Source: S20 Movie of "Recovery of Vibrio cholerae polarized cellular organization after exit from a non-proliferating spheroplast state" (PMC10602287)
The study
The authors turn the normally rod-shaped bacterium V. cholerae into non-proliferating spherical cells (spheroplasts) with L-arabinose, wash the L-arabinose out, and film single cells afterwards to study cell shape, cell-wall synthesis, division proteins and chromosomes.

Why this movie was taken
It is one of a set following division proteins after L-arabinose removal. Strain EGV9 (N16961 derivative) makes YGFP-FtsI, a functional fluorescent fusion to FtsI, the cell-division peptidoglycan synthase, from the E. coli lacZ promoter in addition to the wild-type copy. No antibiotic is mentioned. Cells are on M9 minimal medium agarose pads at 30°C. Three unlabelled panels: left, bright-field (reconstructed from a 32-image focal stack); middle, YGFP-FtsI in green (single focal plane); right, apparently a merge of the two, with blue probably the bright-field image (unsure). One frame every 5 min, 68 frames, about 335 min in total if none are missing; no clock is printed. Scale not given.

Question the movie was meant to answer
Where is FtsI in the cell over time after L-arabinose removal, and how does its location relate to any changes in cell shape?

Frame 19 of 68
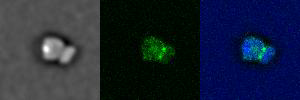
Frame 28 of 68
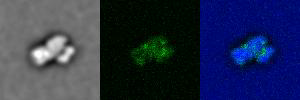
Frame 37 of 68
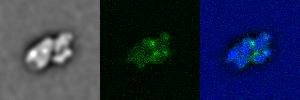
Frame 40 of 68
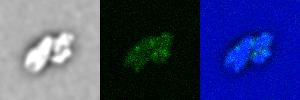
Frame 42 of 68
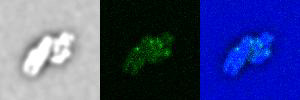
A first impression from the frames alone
The sphere is sliced into slabs, so a septal face may become the side wall of a new rod. Seen: the small lobe cut off in frames 18-20 is a narrow bar lying along the junction, parallel to the plane marked by the two FtsI foci, and it later pinches across that bar. The middle lobe later yields an inner arm lying side by side with its sisters, and by frames 54-68 many rods stand in parallel. Known: in a normal rod the septum becomes two poles and the long axis stays perpendicular to it. Inference: here the distance between a septum and the old envelope may set rod width, so a face built by FtsI would become side wall and the growth axis would turn by about 90 degrees. Rod width could then come back partly through division rather than only through MreB-guided thinning. The parallel packing could also come from later sliding on the pad.

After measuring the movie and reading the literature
Recovering round cells can split off sideways bars
In 2 of 5 filmed cholera bacteria that divided while recovering from a round state, a cut left a short bar or pair of rods lying along the cut instead of across it, but whether wall built at the cut becomes the side of a rod was not tested, and similarly thin branches return when division is blocked.

What is not known comes first. No movie opened has a wall label, MreB signal or 3D membrane image, so whether wall made at a septum becomes the side of a rod is untested. The one test that could be run, of rod width without division, went against the wider claim.

Normally a rod-shaped bacterium divides across its length and each daughter keeps growing at right angles to the septum. The claim is that recovering round V. cholerae breaks this rule. Daughters lay along the septum at 2 of 3 septa scored, in 2 of 5 cells that could divide.

The first daughter in this movie is the firm case. FtsI marks both ends of a neck in frames 18-19, then closes to one spot. The band lies at 63-70 degrees and the daughter at 53-59. The daughter is nearly twice as long as wide and soon pinches across its middle. It is already so oriented as it is cut off, so later sliding is not the cause. Growth along this axis is weak: in 65 minutes it goes from 17.3 to 19.5 px while turning 14 degrees.

The rest is weaker. The middle lobe is born 45-75 degrees from its septum, nearer the ordinary arrangement. Its inner arm can be explained by branching, and the late parallel rods mix branches, pivoting and ordinary divisions.

The FtsZ movie S19 gives a second case. A dark line with FtsZ near it holds 60-70 degrees over frames 100-128 and lengthens from 10 to 16 px by frame 134 as a rod forms on each side. The rods' alignment was judged by eye, and line detection failed before frame 100. S8, S10 and S21 showed no clear slab in sampled frames.

Division is not needed for thin branches: the ftsZ84 cell makes filaments no wider than rods elsewhere, within a resolution-limited measure, and the paper reports normal diameter there.

The simplest account, inferred, is geometric: a septum that cuts off a piece shorter than it is wide leaves its longest axis in the septal plane. The nearest known result is division perpendicular to the previous plane in S. aureus, with Min oscillation parallel to the septum reported in round E. coli. The source paper prints this bar in Fig 3B without discussing its orientation in the passages read. A disc seen edge-on is not excluded. Pulse-chased wall label with 3D membrane imaging would decide.

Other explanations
1. Disc seen edge-on: the slab may extend along z, so the rod is only a projection. Fluorescence is one plane and bright-field is flattened from a stack. Not excluded at birth (35%).
2. Later sliding or pivoting on the pad: likely for many rods in frames 54-68 (60%). It does not explain the bar in frames 18-22, already parallel as it is cut off, or the S19 line in frames 100-128. It does occur: the S19 line turns 52, 44, 26 deg in frames 134-138.
3. Branching independent of septa: best reading of S8, S10 and S18, and likely for the middle lobe's upper branch and inner arm (60% for those); poor for the first bar.
4. The S19 dark line is trapped periplasm or a simple gap: possible (30%). That cell has a periplasm-like notch at its other end, but FtsZ foci lie on the line.

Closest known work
NEAREST OPENED: PMC7427965. S. aureus divides always perpendicular to the previous plane, with chromosomes proposed to segregate parallel to the closing septum; it cites gonococcal MinD oscillating parallel to the completed septum in round rodA E. coli. Same: the next division axis lies in the septal plane. Differs: cocci, no return to rods.
PMC12203958 (opened): review with the same round E. coli result and a long-axis Min model.
PMC11589767 (opened): E. coli L-forms; septal wall alone gives uniform oval cells; after some antibiotics cells lacking ftsZ still form rod-like branches. Same: division as a shaping force, not needed for branches. No septal face becoming side wall in the passages read.
PMC10602287: source, opened.
Abstract only: PMC6193997 (sculpted E. coli Z-rings), PMC4601790 (Min in flattened cells), PMC11481917 (ovococci, where the split cross-wall generates lateral wall as normal growth).
LEFT AS NEW: two cells of a recovering Gram-negative rod in which daughters lie along the septum; the wall-fate idea is only a hypothesis.

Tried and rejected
Division needed for rod width: not supported, as ftsZ84 filaments are no wider by our measure and the paper reports the same. One rule for all three named pieces: rejected, since the middle lobe is born 45-75 deg from septum 2. Per-rod angles for frames 34-68 were too fragmented to use. Gap tracing in S20 merged neighbouring gaps, so its lengths are not used. FtsI fits at frames 21-22 and 30-32 were unstable. S19 line detection before frame 100 did not hold one line. Not runnable: pulse-chased wall label, 3D membrane imaging, MreB in the same cells, and angles over many lineages.

